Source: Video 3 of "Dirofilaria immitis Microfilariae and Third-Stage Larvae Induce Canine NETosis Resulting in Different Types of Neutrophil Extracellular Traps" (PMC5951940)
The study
The authors coculture larval stages of the dog heartworm Dirofilaria immitis (blood microfilariae and infective third-stage larvae, L3) with neutrophils (PMN) isolated from dog blood. They test whether the larvae make PMN release neutrophil extracellular traps (NETs: extracellular DNA with histones and granule proteins), and what happens to the larvae.

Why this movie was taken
It belongs to the larval survival assay, in which PMN (2 × 10^5) and L3 (10 per sample) were kept in culture wells at 37°C and 5% CO2 for 24 to 72 h. Survival was judged by presence or absence of larval motility, with non-exposed larvae as reference. This movie shows L3 coculture after 72 h of exposure. It is a single-panel bright-field view, with no fluorescent marker, so DNA is not labelled here. The worm is an L3; the cells added were canine PMN. Frame interval, duration and scale are not given, and no clock or scale bar is visible.

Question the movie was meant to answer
After 72 h with PMN, what is the state of the larva, judged by its motility, and how is it placed relative to the cells and material around it?

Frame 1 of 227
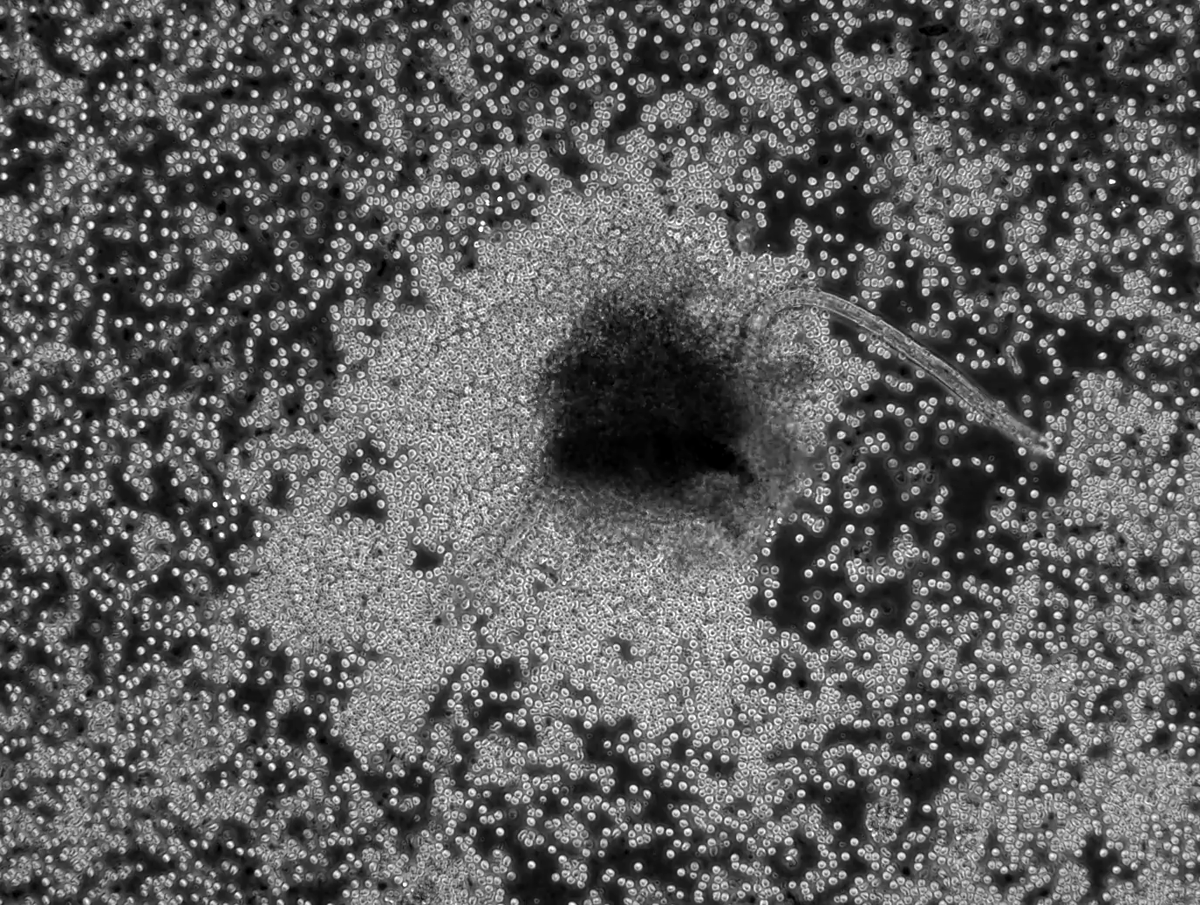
The system pits a parasite against cells far too small to engulf it. A *D. immitis* L3, the stage a mosquito delivers into the skin, is a pressurised tube inside a tough, flexible cuticle; its longitudinal muscles contract against that pressure to bend the body, so motility reports working nerve and muscle. Neutrophils facing a target too large for phagocytosis can adhere, degranulate or release NETs, whose sticky DNA can tether cells to each other and to a worm. The assay asks whether 72 h of this contact stops or merely hampers the larva.

Here the cells have gathered into a large aggregate around part of the larva: a single layer of round cells thickens toward a core piled deep enough to block light. The larva curves into the edge of this mass, where its outline is lost, while one tapered end lies free with few cells attached and its cuticle and internal column look continuous. So the larva seems anchored rather than coated. The cell-poor patch beside the free part may have been swept by its bending or emptied as cells joined the clump. NETs probably help bind the aggregate, but unlabelled DNA cannot confirm this, and a single frame cannot show whether the larva is alive.

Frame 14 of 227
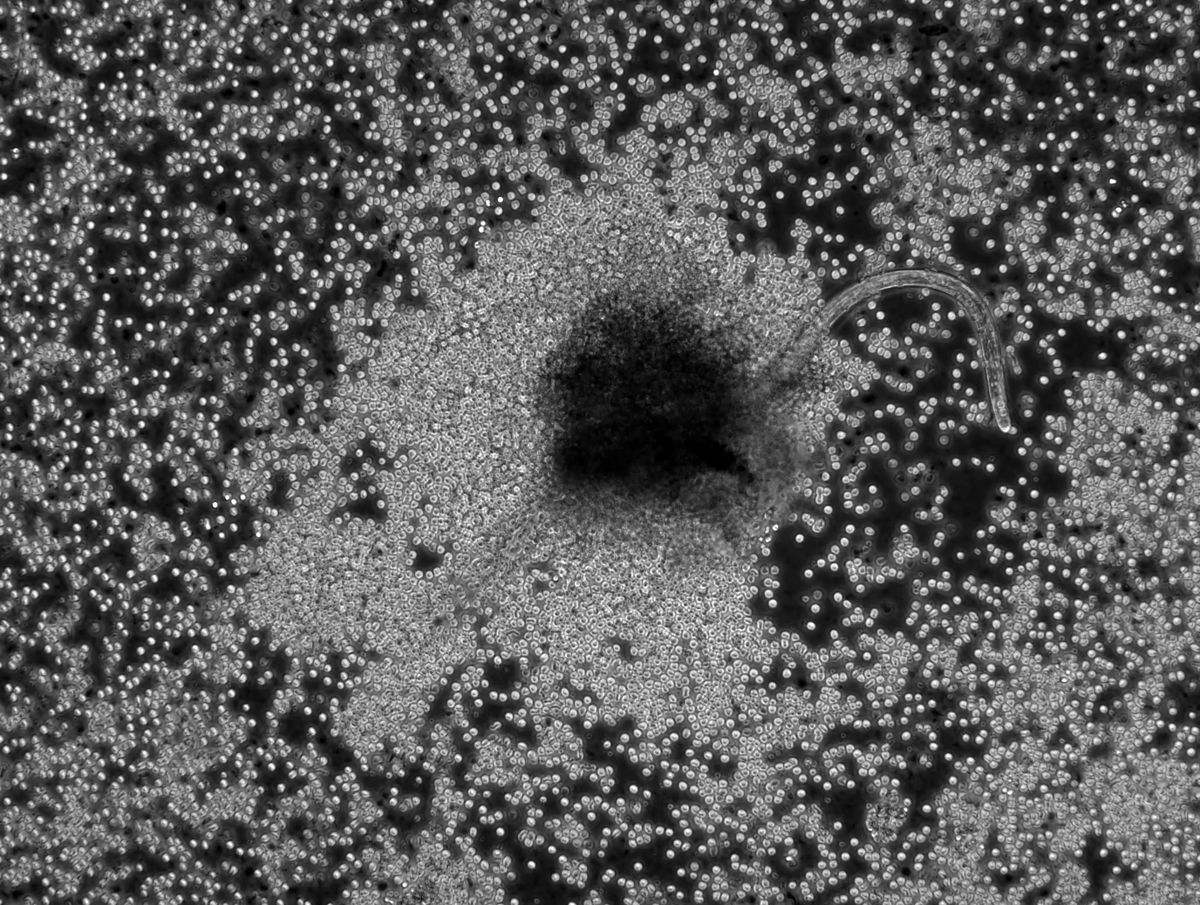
The larva is alive: its free part flexes actively, so nerve and body-wall muscle still work after 72 h with the neutrophils. The tip first swings outward, then the body bends into a hook. The bend, initially at the edge of the aggregate, shifts outward along the free part while the segment behind it straightens. That change of shape needs muscle shortening on one side; drifting fluid would also have carried the loose cells, which stay put.

The dark core barely shifts as the body flexes beside it, which supports anchoring. On the far side of the core, a faint, blurred strand also swings and returns, probably the larva's other end, though a second larva is possible. If it is the same animal, the clump grips its middle and leaves both ends mobile.

Neutrophils beneath the moving body are hardly displaced, so it probably flexes above the settled layer; this weakens my earlier idea that bending swept the patch clear.

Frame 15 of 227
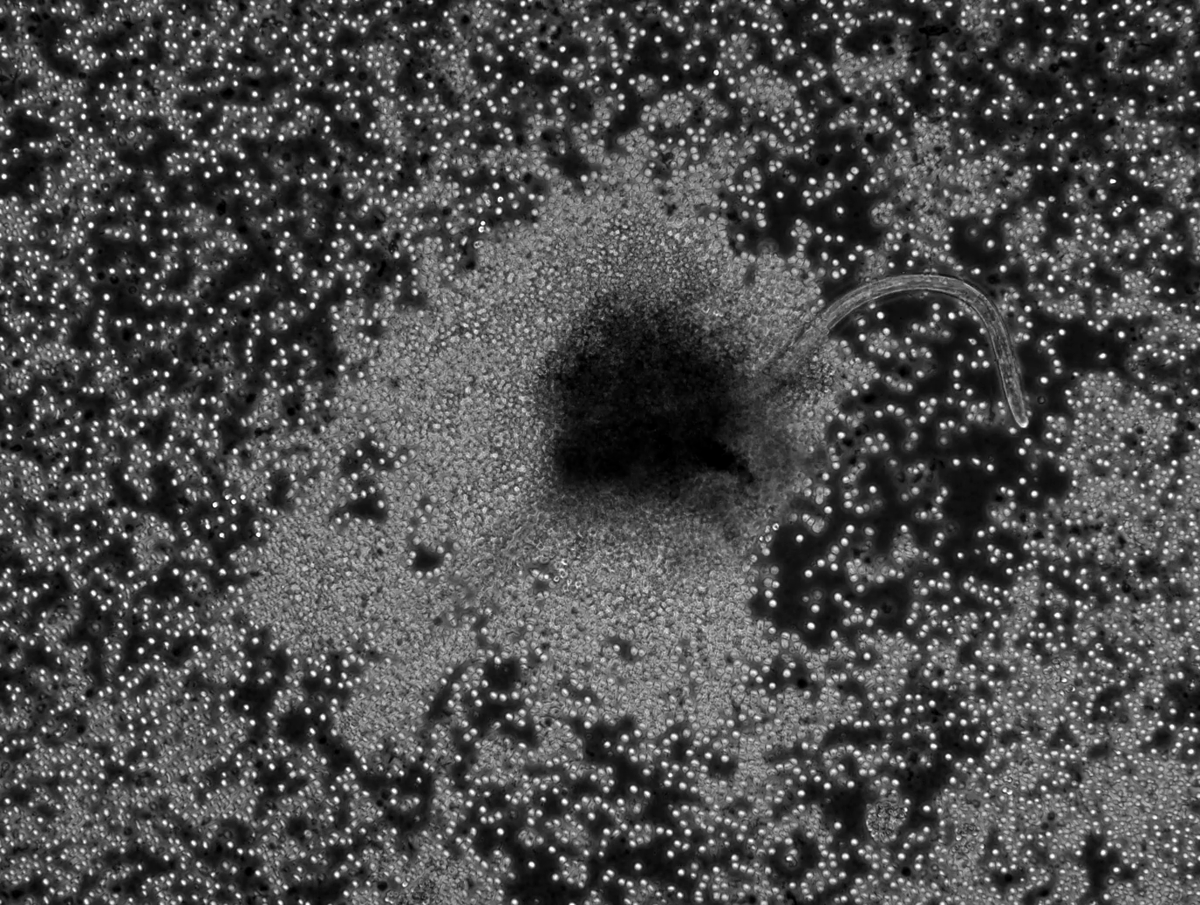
The larva makes only a small movement here: the free tip swings slightly outward and the hook opens a little, while the part entering the aggregate holds its place. This fits continued muscle control around a fixed anchor, though so small a step adds little to the motility already seen.

The neutrophils have not visibly changed state. Their switch from ringed outlines to bright spots across the whole field is a refocus, not lysis or NET release, and they keep their positions. The new plane does reveal depth: the settled cells blur while the larva's outline stays readable, and a few cells at the edge of the mass sharpen. If the focus moved upward, as seems likely, these cells sit on top of others and the larva flexes above the bottom layer, as I suggested. The core stays dark in both planes, consistent with a deep pile of cells and perhaps debris; what binds it remains unlabelled.

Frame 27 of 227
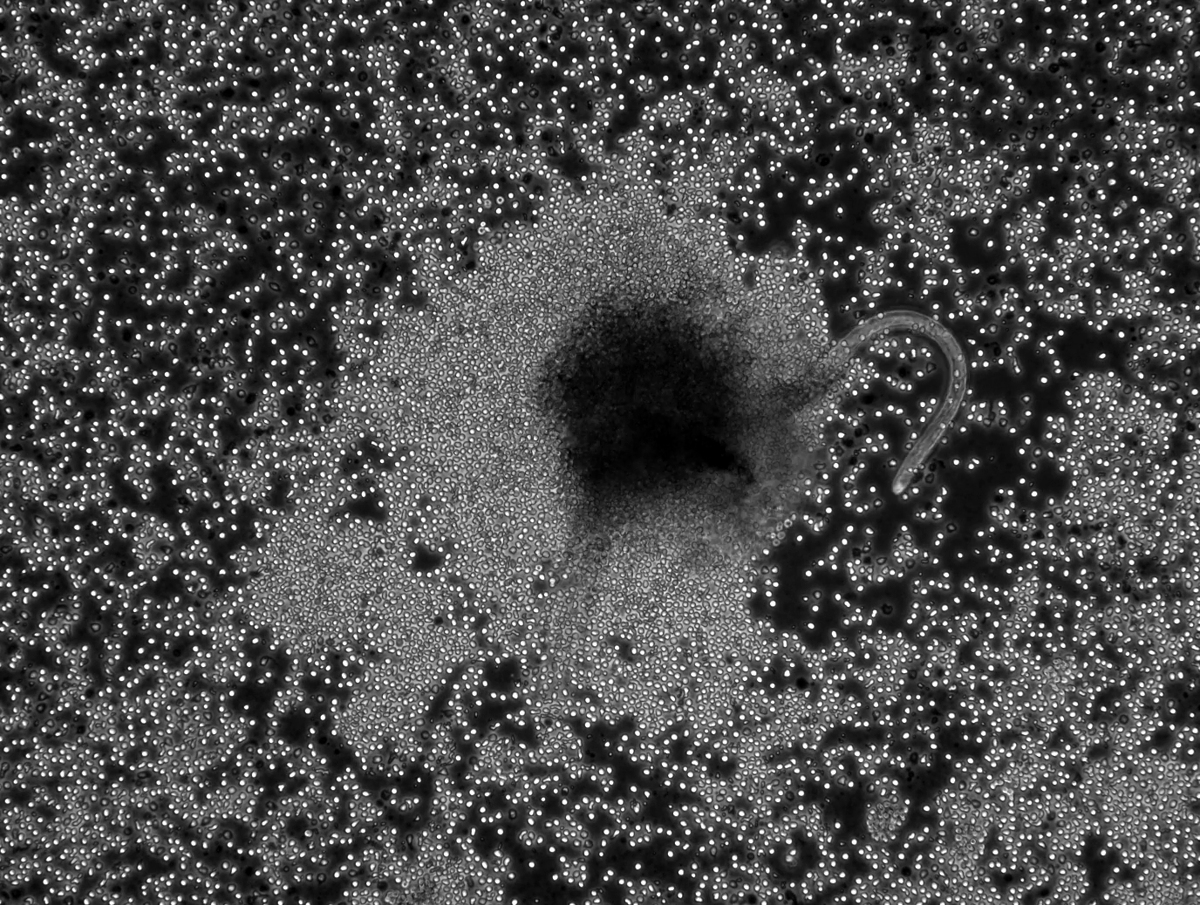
The larva completes another bending cycle, reaching outward and then curling back. The free part first straightens next to the aggregate, carrying the curve toward the tip; then the curve tightens until the tip points back toward the clump. Reversing a bend this way requires alternating contraction and relaxation of opposing body-wall muscles, so neuromuscular control persists beyond a single reflex or twitch.

The strand beyond the core moves in the same phase, sweeping toward the side to which the free tip curls. This strengthens the idea of one animal held by its middle and flexing both ends, although the dark core hides the connection and a second larva is still possible.

The exposed length hardly changes, and the body still enters the mass at nearly the same place, so this effort bends the larva without pulling it free. The surrounding neutrophils stay settled. The clump thus restricts travel more than movement; whether NETs provide the grip remains unproven here.

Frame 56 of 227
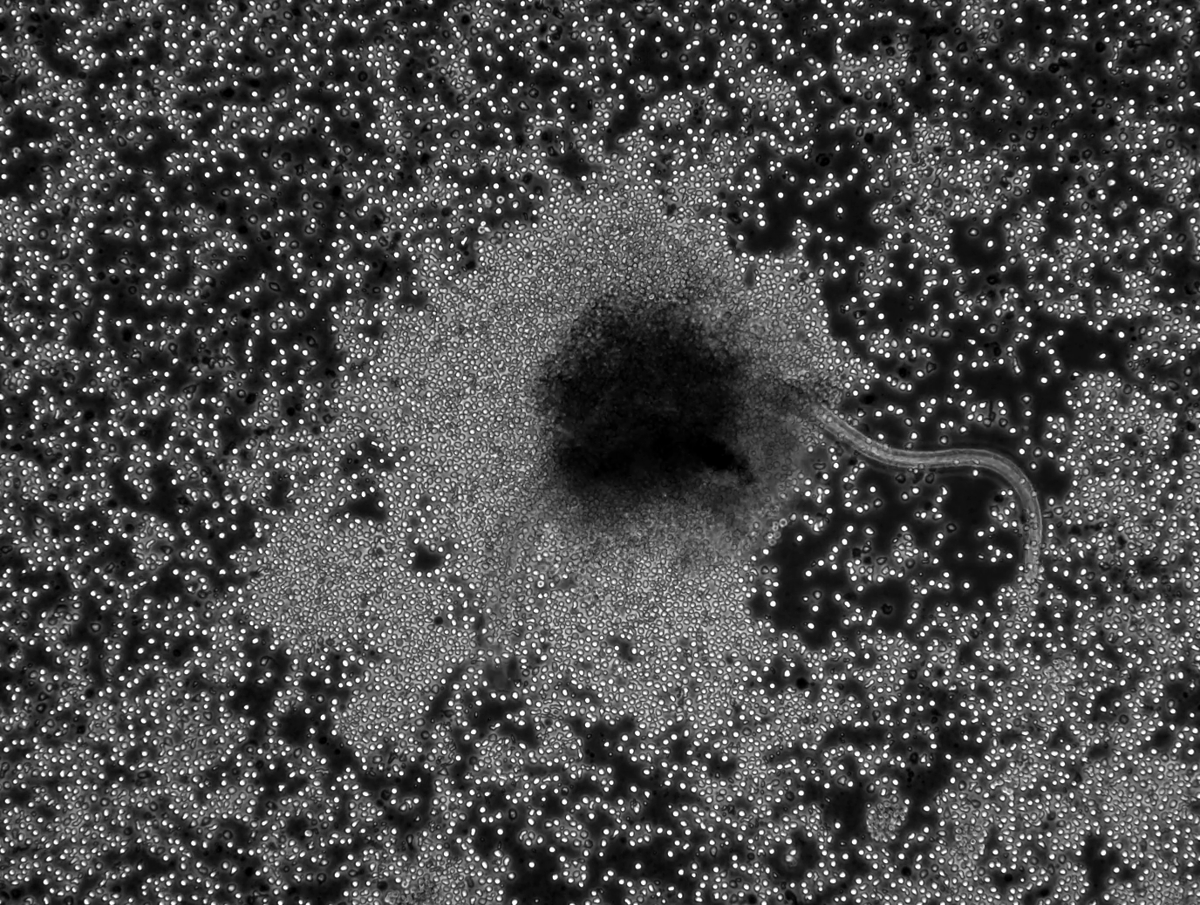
The larva now forms two opposite bends at once: the free part swings down past the edge of the aggregate while a counter-curve develops beside the clump, turning the hook into an S. The original bend moves toward the tip, as expected if dorsal and ventral muscles contract on opposite sides of successive segments. This is coordinated undulation rather than twitching. The blurred tip probably means that end has left the focal plane.

The body pivots where it enters the mass without gaining much exposed length. Dark, clustered material at the entry gives by less than a third of a body width, and the core deforms slightly, while cells farther out stay put. So the grip is probably compliant, with the body turning against clustered cells more than carrying them along.

The strand beyond the core beats faster: it swings outward and back twice, finishing with its own curve, during a single sweep of the free part. This weakens my same-phase argument for one animal. Two ends of one larva bending at different tempos on either side of a clamped middle, or two larvae, would both fit.

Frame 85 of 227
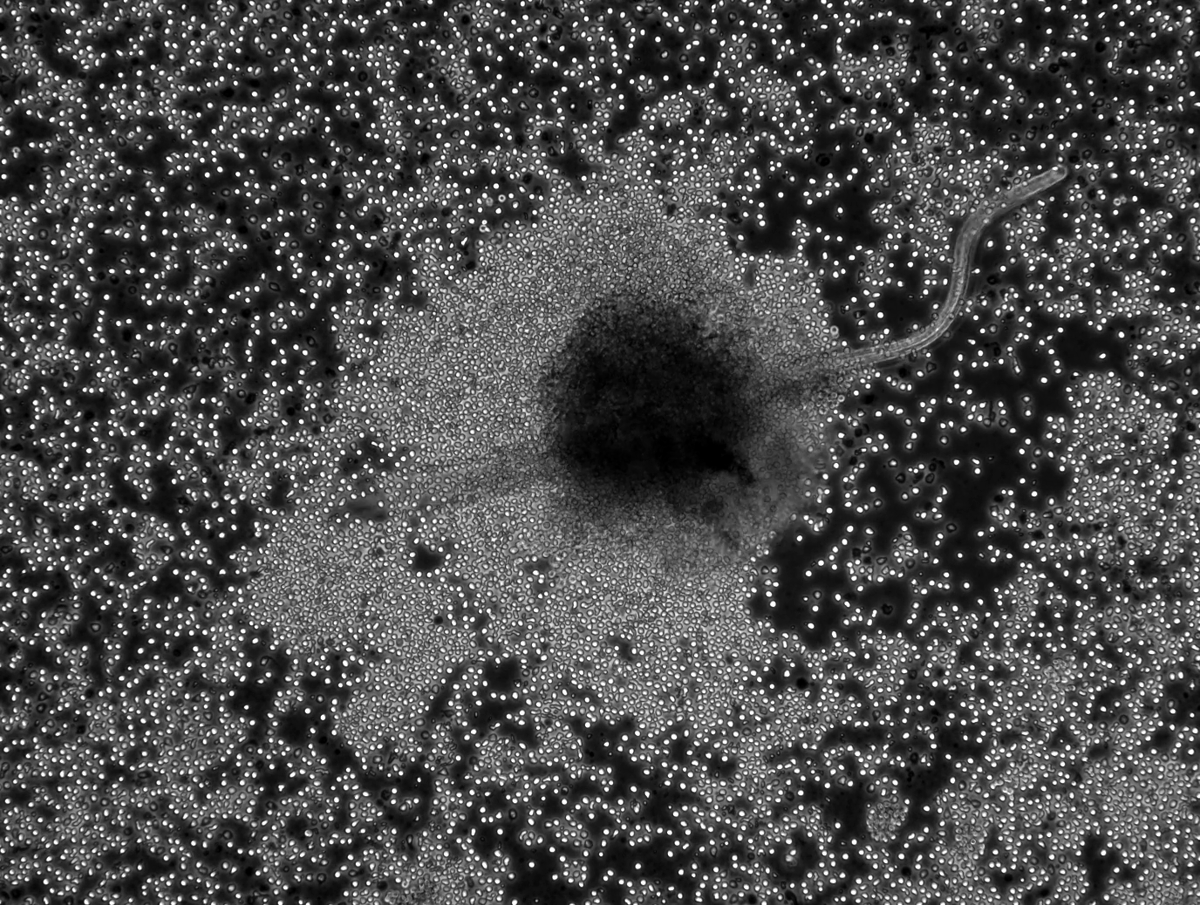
The larva reverses its stroke, swinging its free part from one side of the anchor through straight-out to the opposite side. The hook near the tip relaxes while the counter-curve beside the clump deepens, so the muscle band that was stretched probably now shortens there and levers the rest of the body across. The S-shape persists throughout, and the returned, sharp tip shows an intact outline.

The grip gives but does not release. The body re-angles where it enters the mass and the core's edge deforms by up to about half a body width, yet the clustered material at the entry barely follows and exposed length hardly changes. Outlying neutrophils keep their places as the body passes over them.

The strand beyond the core wavers, then swings late, until it lies nearly in line with the entering body. That alignment fits one larva whose hidden middle has straightened, modestly reviving the single-animal reading, though two larvae remain possible.

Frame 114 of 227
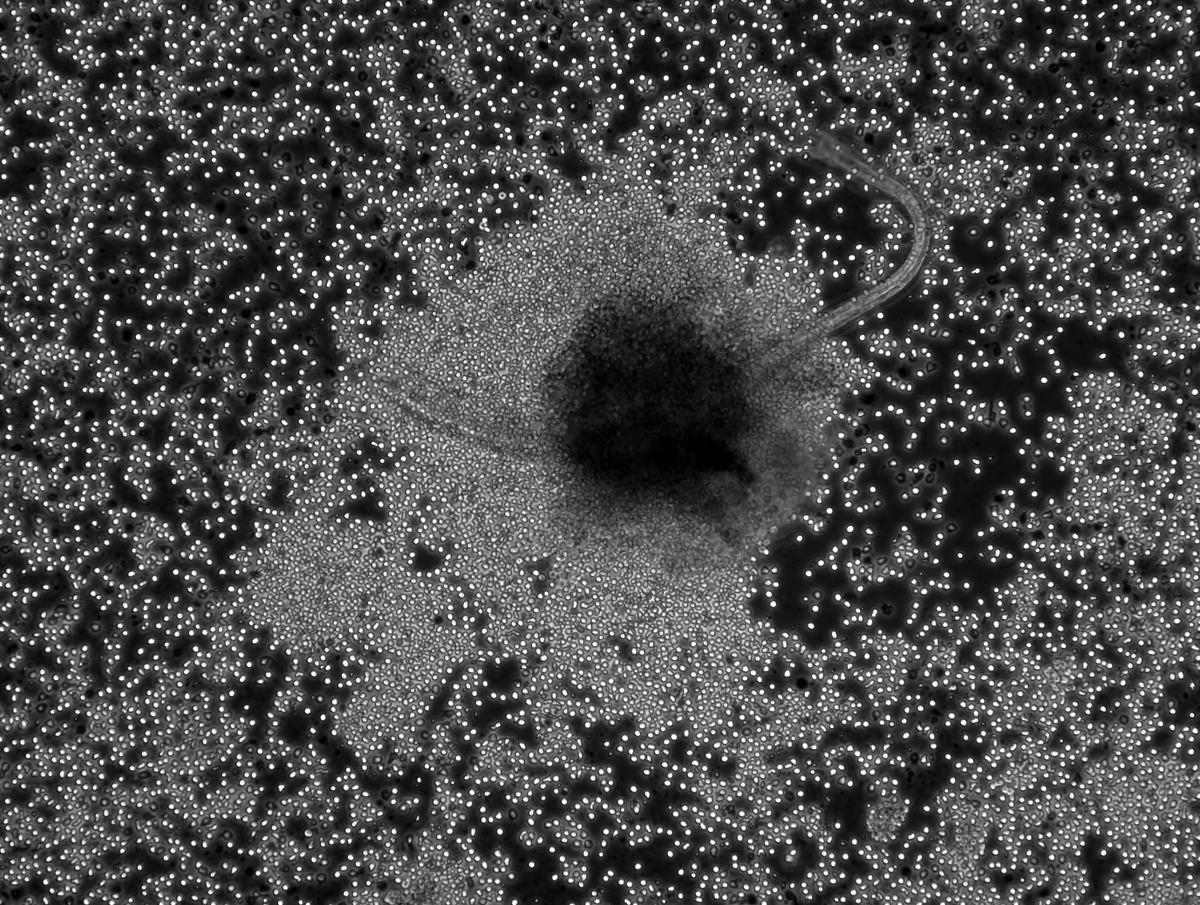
The larva carries a single bend out along its free part, turning the S into a C. The counter-curve that had formed beside the clump moves toward mid-body while the older hook near the tip unwinds; the tip sweeps quickly across, then the new curve tightens more slowly until it points back over the aggregate. This outward-travelling replacement of one bend by the next supports patterned undulation, with shortening probably passing along one muscle band as the opposite band relaxes. The tip blurs as it swings, so it probably leaves the focal plane.

The strand beyond the core first curls away from that side, then crosses over and ends swung the same way as the free tip. Coupled ends of one animal fit, but two larvae are not excluded.

The body pivots at its entry without gaining clear length. The clustered material there follows by no more than about half a body width and is left behind beside the body, so it belongs more to the aggregate than to the cuticle.

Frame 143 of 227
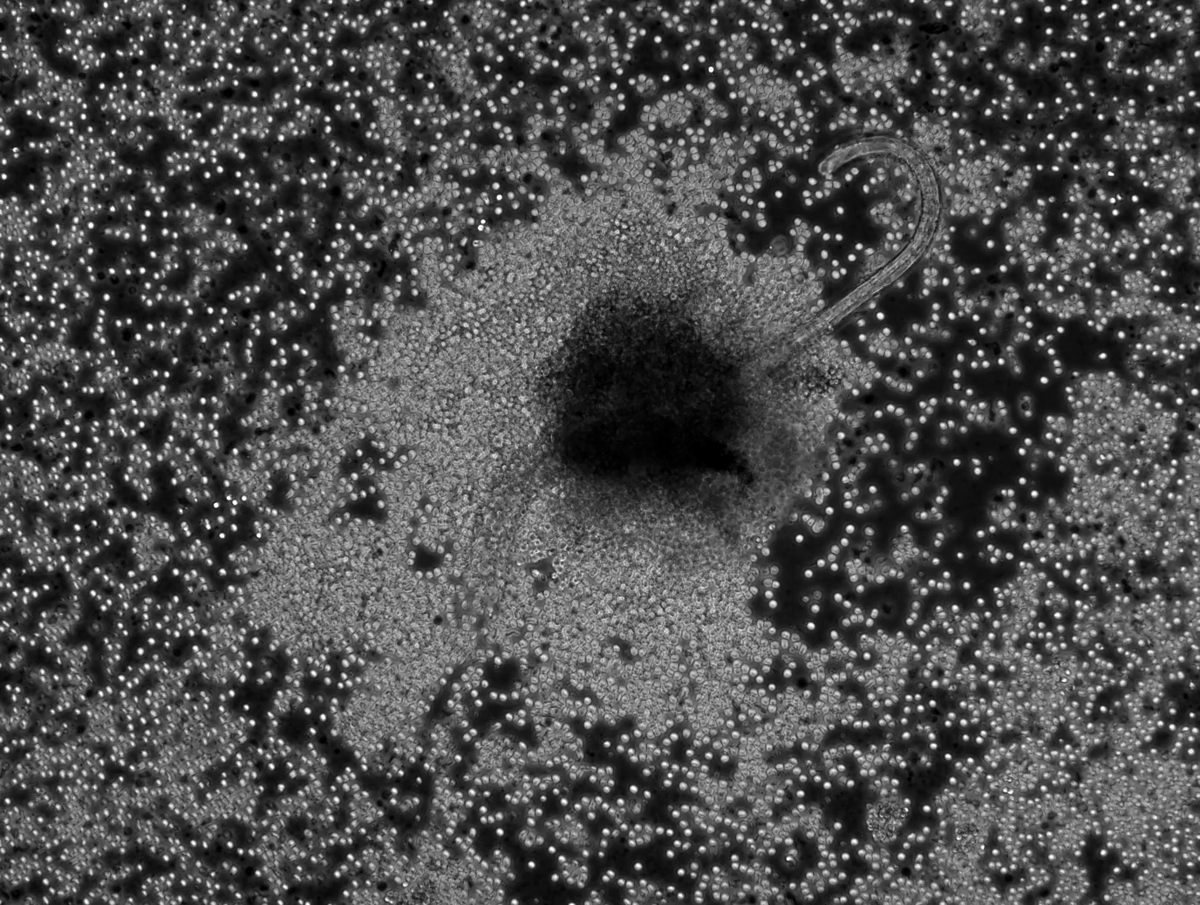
The larva finishes this stroke by passing its bend toward the tip: the C tightens progressively into a terminal hook while the segment beside the clump straightens. Muscle shortening has probably moved outward along one side as the muscle nearer the anchor relaxed. The hook resembles those seen earlier, so the larva is repeating its bending pattern rather than visibly failing.

The strand beyond the core does something different. It crosses its midline, then swings far to the opposite side while the free part stays curled the same way. The matched swing I noted last time was therefore brief; a phase lag along one body or two larvae would both explain it.

Clustered material at the entry stays put as the body pivots away. A refocus, not a change in the neutrophils, brings this material and the larva into sharp view while settled cells blur, so both probably lie above the bottom layer. Exposed length still hardly changes, and the hold persists.

